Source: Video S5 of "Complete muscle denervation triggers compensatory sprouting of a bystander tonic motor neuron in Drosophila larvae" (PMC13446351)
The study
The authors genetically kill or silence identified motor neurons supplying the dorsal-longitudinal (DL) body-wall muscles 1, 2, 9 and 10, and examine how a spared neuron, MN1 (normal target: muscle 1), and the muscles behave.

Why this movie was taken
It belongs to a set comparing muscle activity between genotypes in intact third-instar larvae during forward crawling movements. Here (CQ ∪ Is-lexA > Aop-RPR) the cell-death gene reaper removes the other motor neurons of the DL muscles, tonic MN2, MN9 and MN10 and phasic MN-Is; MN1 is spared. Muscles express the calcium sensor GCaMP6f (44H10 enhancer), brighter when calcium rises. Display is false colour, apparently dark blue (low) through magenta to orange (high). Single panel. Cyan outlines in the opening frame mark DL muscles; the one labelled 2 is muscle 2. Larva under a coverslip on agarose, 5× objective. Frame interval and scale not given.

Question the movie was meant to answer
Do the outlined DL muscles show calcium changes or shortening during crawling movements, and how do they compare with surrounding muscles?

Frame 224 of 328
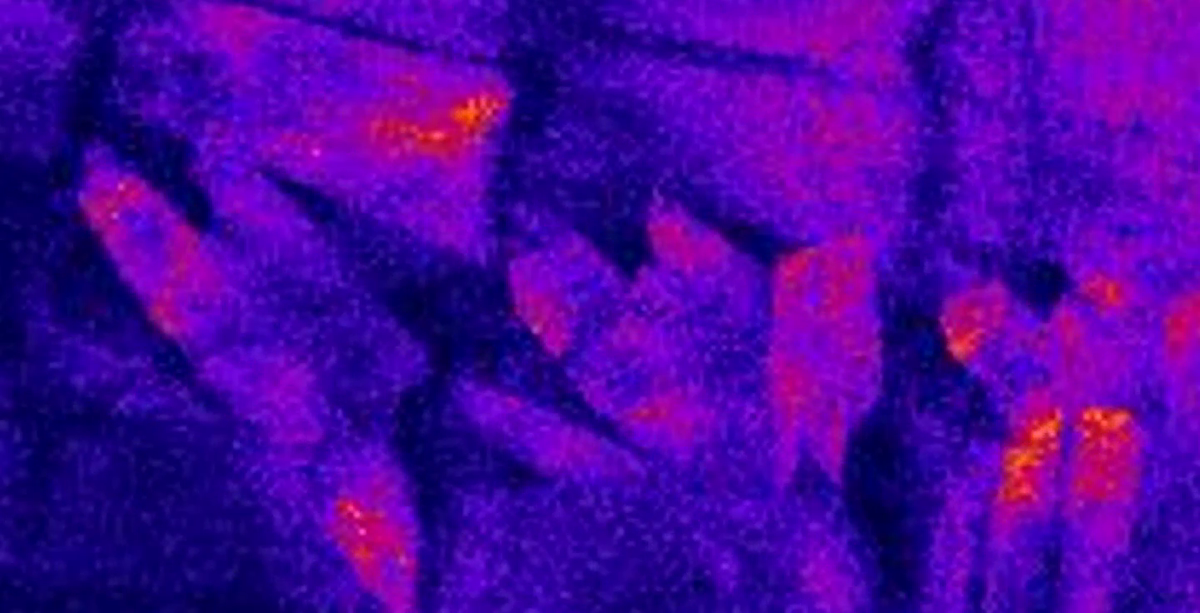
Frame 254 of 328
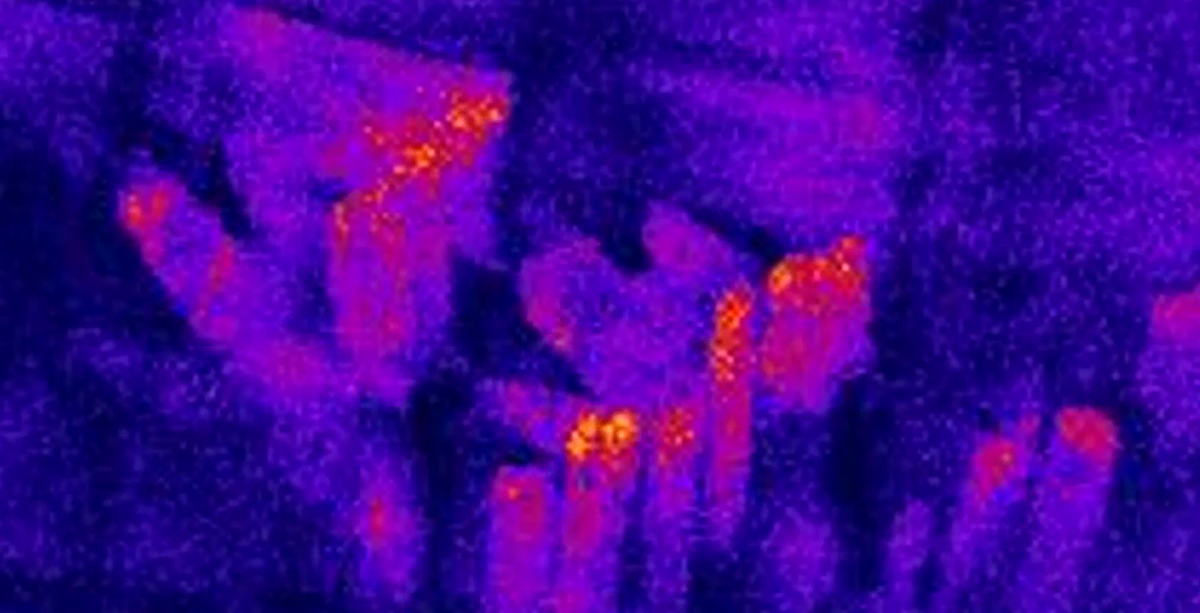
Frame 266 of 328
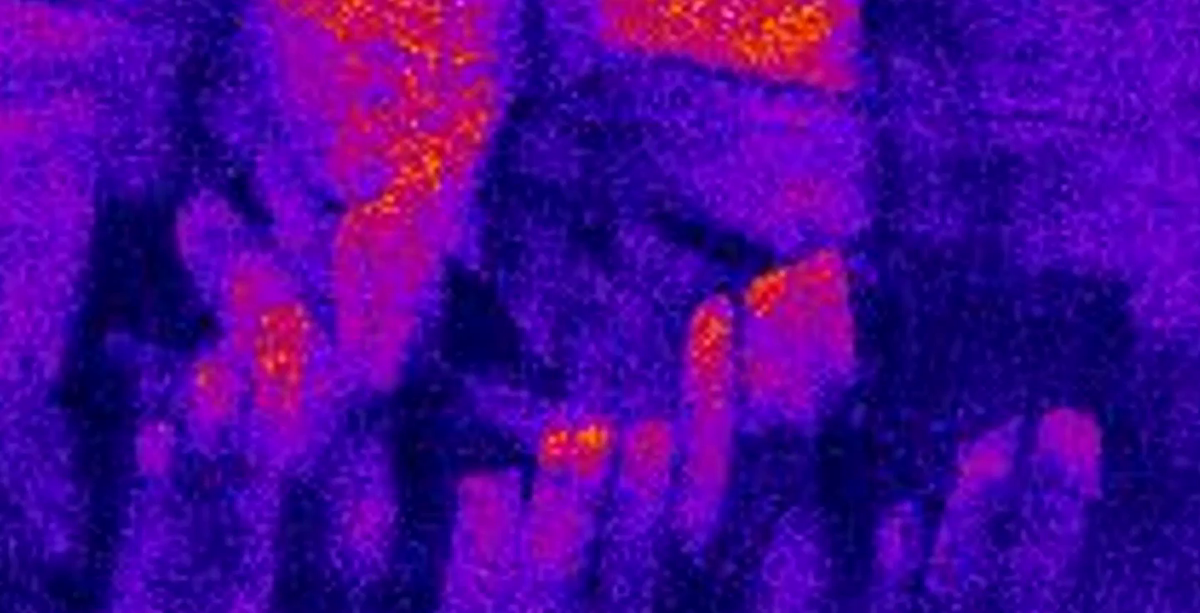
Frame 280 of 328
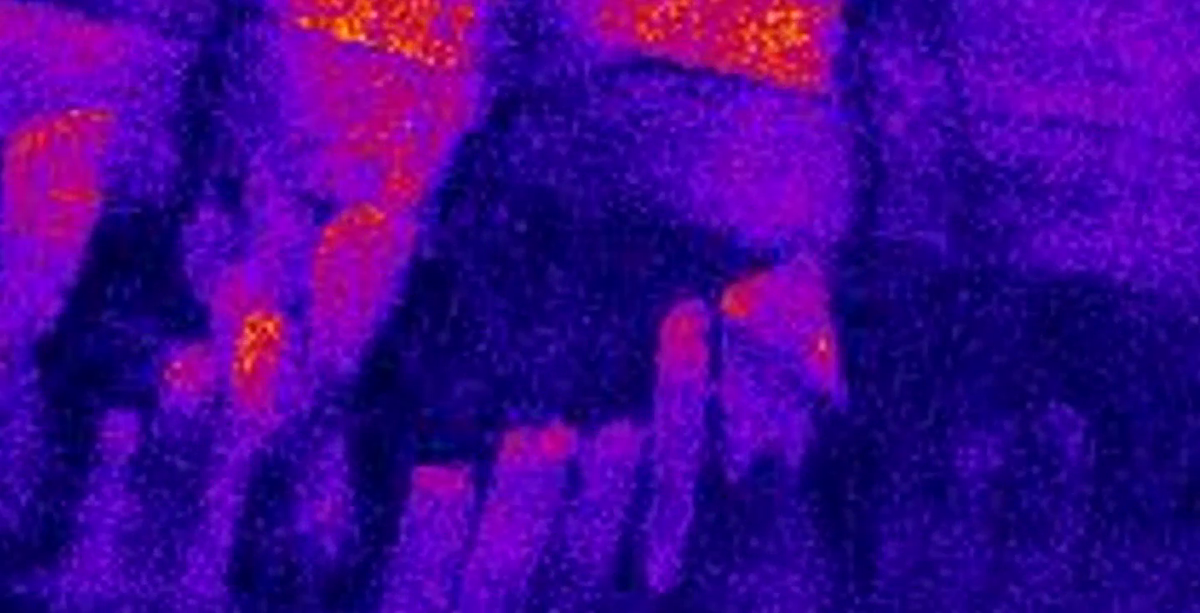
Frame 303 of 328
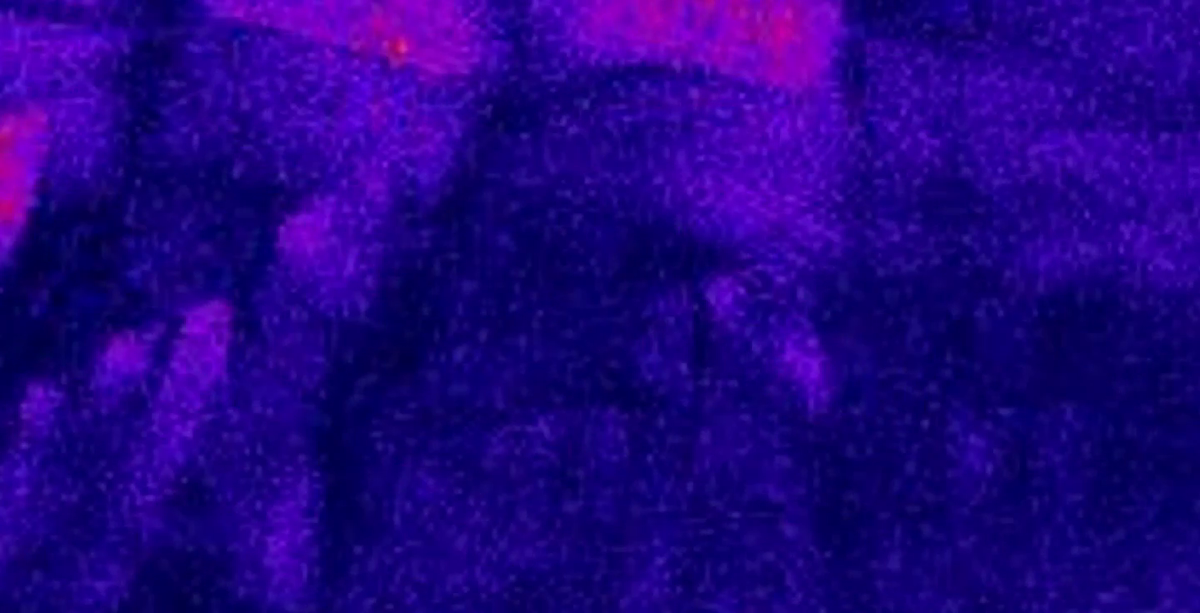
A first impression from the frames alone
The 2/10 strip responds in the leading segment but hardly in the middle one during the same wave. Seen: from frame 262 the leading strip turns bright across much of its width and narrows with its segment. The matching middle strip stays dim, although the band just dorsal to it is among the brightest tissue. A sharp edge separates band and strip in the middle segment, so the contrast there falls between fibres and is not a smooth focus gradient. Known: both segments should have lost MN2, MN9, MN10 and MN-Is. Inference: the spared MN1 may capture different neighbours in different segments, so rescue could vary by segment within one animal; incomplete killing in the leading segment is an alternative. The card's 'All 4 Muscles Active' is not equally apparent in both segments.

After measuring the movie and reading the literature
Rescued muscles respond unevenly in neighbouring segments
In one crawling wave of one fly larva whose other dorsal motor neurons had been killed, the lower dorsal muscle strip brightened clearly in one of the two segments whose upper strip responded, and hardly at all in the other; why is untested.

The tests that would prove the proposed cause cannot be run here: there is one wave, no staining of these segments and no calcium-insensitive marker. One measurement also speaks against it. At frames 128-134 the middle 2/10 strip brightened by about 30% alongside its band, in the same proportion as control. Either that strip can be driven, or the dorsal wall tilted.

The larva has lost the neurons for muscles 2, 9 and 10 and the shared phasic neuron; MN1 is spared (genotype on the title card). Muscles 1 and 9 overlap as a dorsal band, 2 and 10 as the strip below. The pairs can be separated, their members cannot.

What is seen: in the frame 259-285 event, the strip rose clearly in 1 of 2 segments whose band rose strongly. In the leading segment the band went from 40 to 100 and the clean dorsal part of the strip from 53 to 80. In the middle segment the band went from 51 to 104 and the strip from 53 to 52. A sharp septum excludes glare there. Peak strip/band ratios are 0.62 and about 0.01, against 0.65-0.73 in three control segments, the control being measured with fixed regions. The posterior segment had a weak band rise and a flat strip, and decides nothing. Shortening was about 29% leading and 16% middle, on approximate boundaries.

The first reader overstated the leading strip. Its bright spot and a crossing lateral muscle predate the event; the new rise is a dorsal wedge fading ventrally. Both bands also brighten in one acquisition step, unlike the sequence in control, and oblique muscles fade meanwhile, so a plane shift stays possible although the septum barely changes.

Best explanation, inferred, about 40% likely: MN1 drives different neighbours in the two segments. The source makes this plausible. MN1 sprouts in 70.3% of segments, reaches none of these muscles in 26.6%, and captures muscle 2, 9 and 10 in 70.4%, 54.7% and 46.6% of sprouting segments; Fig S3A shows one larva sprouting in A1-A3 and A5 but not A4. The paper calls all four muscles active and pools hemisegments; stills in Fig 4A that appear to be this wave show the dim middle strip without comment.

What remains new is small: a possible functional counterpart, in two adjacent segments of one larva, of variability the authors already count anatomically. It qualifies the label on this movie and does not overturn the paper. Several waves followed by staining of MN1 boutons in the same segments would settle it.

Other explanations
1. Focus, tilt or body curvature, about 0.20. FOR: dorsal regions of two or three segments change together at 128-134, about 229, 254 and 257-259; middle oblique muscles fade from 49 to 29 over the event. AGAINST: septum darkness barely changes (31 to 36) as the band doubles, lateral muscles move smoothly, and the strip beside the septum stays flat.
2. Overlap by a lateral muscle and a partial-width rise inflate the leading strip, about 0.15 as the whole cause; it certainly contributes. FOR: spot and lateral muscle bright beforehand. AGAINST: the dorsal wedge jumps with its band (56, 70, 76) while the lateral muscle goes 73, 77, 79.
3. Middle strip connected but not recruited, or too weakly, in this event, about 0.15. FOR: the rise at 128-134. AGAINST: that rise may be tilt; one wave cannot separate them.
4. Surviving target neurons in the leading segment, about 0.10. FOR: residual Dlg on one muscle in the related MN1-CQ-Is reaper larvae. AGAINST: authors report clearance in CQ-Is reaper larvae and loss of activity on MN1 silencing, but not for this larva.
Glare from the band: rejected in the middle segment.

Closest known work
Nearest: PMC13446351 (source, opened). Same movie and genotype; segment-to-segment variability of MN1 sprouting is quantified in fixed tissue. Left as new: only a description, in one wave, of adjacent segments with different 2/10 calcium responses.
PMC7424871 (opened): ablation of MN1-Ib or MNIs; reports MNIs on muscle 1 in 72% of A2-A4 hemisegments and no sprouting onto M1 when one input is lost; cites Chang and Keshishian 1996 (not opened). Same: innervation varies naturally. Differs: no muscle calcium compared across segments after full denervation.
PMC13596154 (opened, 1,846 characters available): same group's anatomy protocol including sprouting penetrance.
PMC10409504 (abstract only): synchronous activity of lateral transverse muscles; a lead for the synchronous onset, not a test.

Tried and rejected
Glare from the bright middle band: change falls to +1 across the septum. Saturation: top pixels only at 117 of 255. Duplicate frames: only distinct frames used. Splice at 257-259: lateral muscles move smoothly and overall change (7.4) is modestly above neighbouring steps (5-6). Bleaching: the band doubles while the strip is flat. 2/10 simply weaker than 1/9 everywhere: control ratio 0.65-0.73 in 3 of 3 segments.
Not rejected: plane shift or tilt; synchronous onset; a connected but unrecruited middle strip.
Corrected on re-check: the first draft compared a wave mean on tracked ROIs with a control peak on fixed ROIs; peaks are now compared on both sides, with the fixed control ROIs disclosed. The posterior segment's result was missing and is now given.

